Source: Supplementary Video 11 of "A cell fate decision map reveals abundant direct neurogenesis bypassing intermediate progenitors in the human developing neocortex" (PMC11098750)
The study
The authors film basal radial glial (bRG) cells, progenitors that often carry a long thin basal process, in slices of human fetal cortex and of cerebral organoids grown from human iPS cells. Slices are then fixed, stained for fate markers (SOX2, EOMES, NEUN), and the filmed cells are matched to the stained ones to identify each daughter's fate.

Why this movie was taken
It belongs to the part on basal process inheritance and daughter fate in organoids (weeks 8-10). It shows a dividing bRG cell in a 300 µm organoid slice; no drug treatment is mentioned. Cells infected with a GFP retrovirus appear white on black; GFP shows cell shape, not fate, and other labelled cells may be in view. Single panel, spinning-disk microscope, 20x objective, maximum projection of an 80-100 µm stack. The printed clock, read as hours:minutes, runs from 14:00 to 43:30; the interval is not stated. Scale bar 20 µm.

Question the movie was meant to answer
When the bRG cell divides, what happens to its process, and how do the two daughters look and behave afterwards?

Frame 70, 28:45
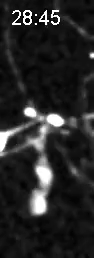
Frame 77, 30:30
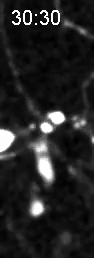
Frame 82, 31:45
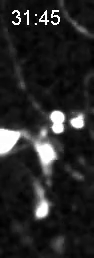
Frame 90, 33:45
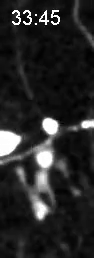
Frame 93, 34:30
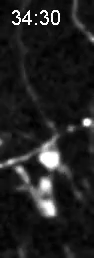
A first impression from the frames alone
Both daughters sprout new protrusions from the side that faced the division bridge. Seen: the neck is replaced by a gap at about 29:30. The sister's first wisp appears at 30:30 on its facing side and becomes a true process by 31:30-31:45. The inheriting daughter forms a tail, and then a branching foot at 32:15-32:30, on its own facing pole. Known: in some neurons the first neurite has been reported to form near the last cytokinesis site. Inference: the abscission site, or a midbody remnant there, could mark where the non-inheriting daughter builds its process. That would make its new polarity a product of division geometry rather than random regrowth. A stretched bridge remnant that was simply kept and elongated is the main alternative.

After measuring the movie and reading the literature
Sister cells put out processes facing each other
In one filmed division of a human brain progenitor, both daughters put out protrusions on the sides that had faced each other, but the film cannot tell new growth from a stretched remnant of their shared neck, and in none of three other scorable divisions did the non-inheriting daughter clearly do this first.

Stated first: the causal idea cannot be tested here, because there is no midbody, centrosome or membrane label, and the one test that could be run, direction in other divisions, went against a rule (0 of 3 scorable movies).

The dividing cell is the one in Fig. 5a. Its upper daughter, which keeps the basal process, was scored as a basal radial glial cell and its lower daughter as a neuron. The first reader saw both put out protrusions on the sides that had faced each other.

The protrusions are real in this one division. The cell divides at 28:15, and half an hour later the upper daughter lies about 20 µm above its sister, with a neck between them. The neck thins to near background at about 29:30. The lower cell's wisp is faint from 30:00, clear of background by 30:45 and a thin process by 32:00. The upper cell makes a branching foot from 32:15, and its soma later descends along it.

Whether they are new is not settled. The lower cell's strand reappears at the same position after its dip, which suggests a stretched stub, but it is at background in frame 74. The upper tail lasts until 30:30, then its region is near control for an hour before a foot extends; the cell was climbing out of that fixed region. I favour remnants that then grew, at about 55%.

The proposed meaning is not supported. The bridge, the basal process and the upward direction nearly coincide. The process starts 11-28° off the line to the sister and bends away. The division axis at 28:15 was 71-83° from it in projection, weak evidence because the pair turned quickly. In Video 14 the lower daughter first grows two far-side processes, although its mother had a filament there and contact could hide facing growth. In Video 12 the first process also points away, although the soma is itself elongating. Video 15 is mixed. Videos 13 and 6 could not be scored.

The paper reports process regrowth but, in the passages found, not where on the cell it begins, and Fig. 5a skips these hours. The idea is in print for worms and flies: a review says that newborn neurons appear to use cytokinesis remnants to set the first-neurite pole. What is left is one human example consistent with it and with simpler readings. Measuring the angle in more of the paper's asymmetric pairs, with a midbody label, would decide.

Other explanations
1. Abscission site or midbody places the process (about 10%). For: facing pole, 11-28° off the sister direction, strand lost then seen again at the same x. Against: 0 of 3 other scorable divisions, 2 of them far-side first; the early division axis in projection, about 22° at f68, is 71-83° from the process. That axis turned within 30 min, so it is weak evidence.
2. Tissue or radial cue sets direction (about 30%, including true new growth unrelated to the bridge). For: the bridge, the basal process and 'up' nearly coincide, so they cannot be separated; Video 15's regrowing process also goes basally and obliquely. Against: Videos 12 and 14 begin apically.
3. Overlap with another labelled process or a display effect (about 5%). For: 80-100 µm maximum projection, bright neighbours, saturated cells, faint onset. Against: the process stays with the sister's soma for hours, and control ROIs are flat at about 7-21.

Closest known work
Nearest opened: PMC9603694, review. It states that newborn neurons in C. elegans and Drosophila appear to use cytokinesis remnants to establish the pole where the first neurite grows, citing Pollarolo 2011 (not opened; not returned by search) and Bai 2020. Same: the hypothesis. Differs: species and cell type. Left as new: one unlabelled human example consistent with it, not evidence for it.
PMC6983721 (Bai 2020; abstract only): midbody and Aurora B in C. elegans morphogenesis.
PMC9638849 (opened): zebrafish; first axon site after filmed divisions related to contact with the basal surface (2 of 2 divisions), not to the bridge.
PMC2398773 (opened): mouse progenitor divisions and early neuronal processes; no link to the bridge in the passages read.
PMC3173449 and PMC9062071 (opened): neuronal polarity; no match for cytokinesis or midbody.
PMC11098750 (source; opened): process regrowth.

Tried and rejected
A rule across pairs: rejected on 0 of 3. Proof that the stubs were retained throughout: withdrawn, since the sister's strand is at background at f74 and the raised ROI mean includes soma blur. Proof of de novo sprouting: also not reached. Noise or repeated frames as the source: rejected for f78 onward; f75-77 are near the noise limit. Videos 6 and 13 as tests: not scorable. Fixed ROIs are limited by cells moving through them.

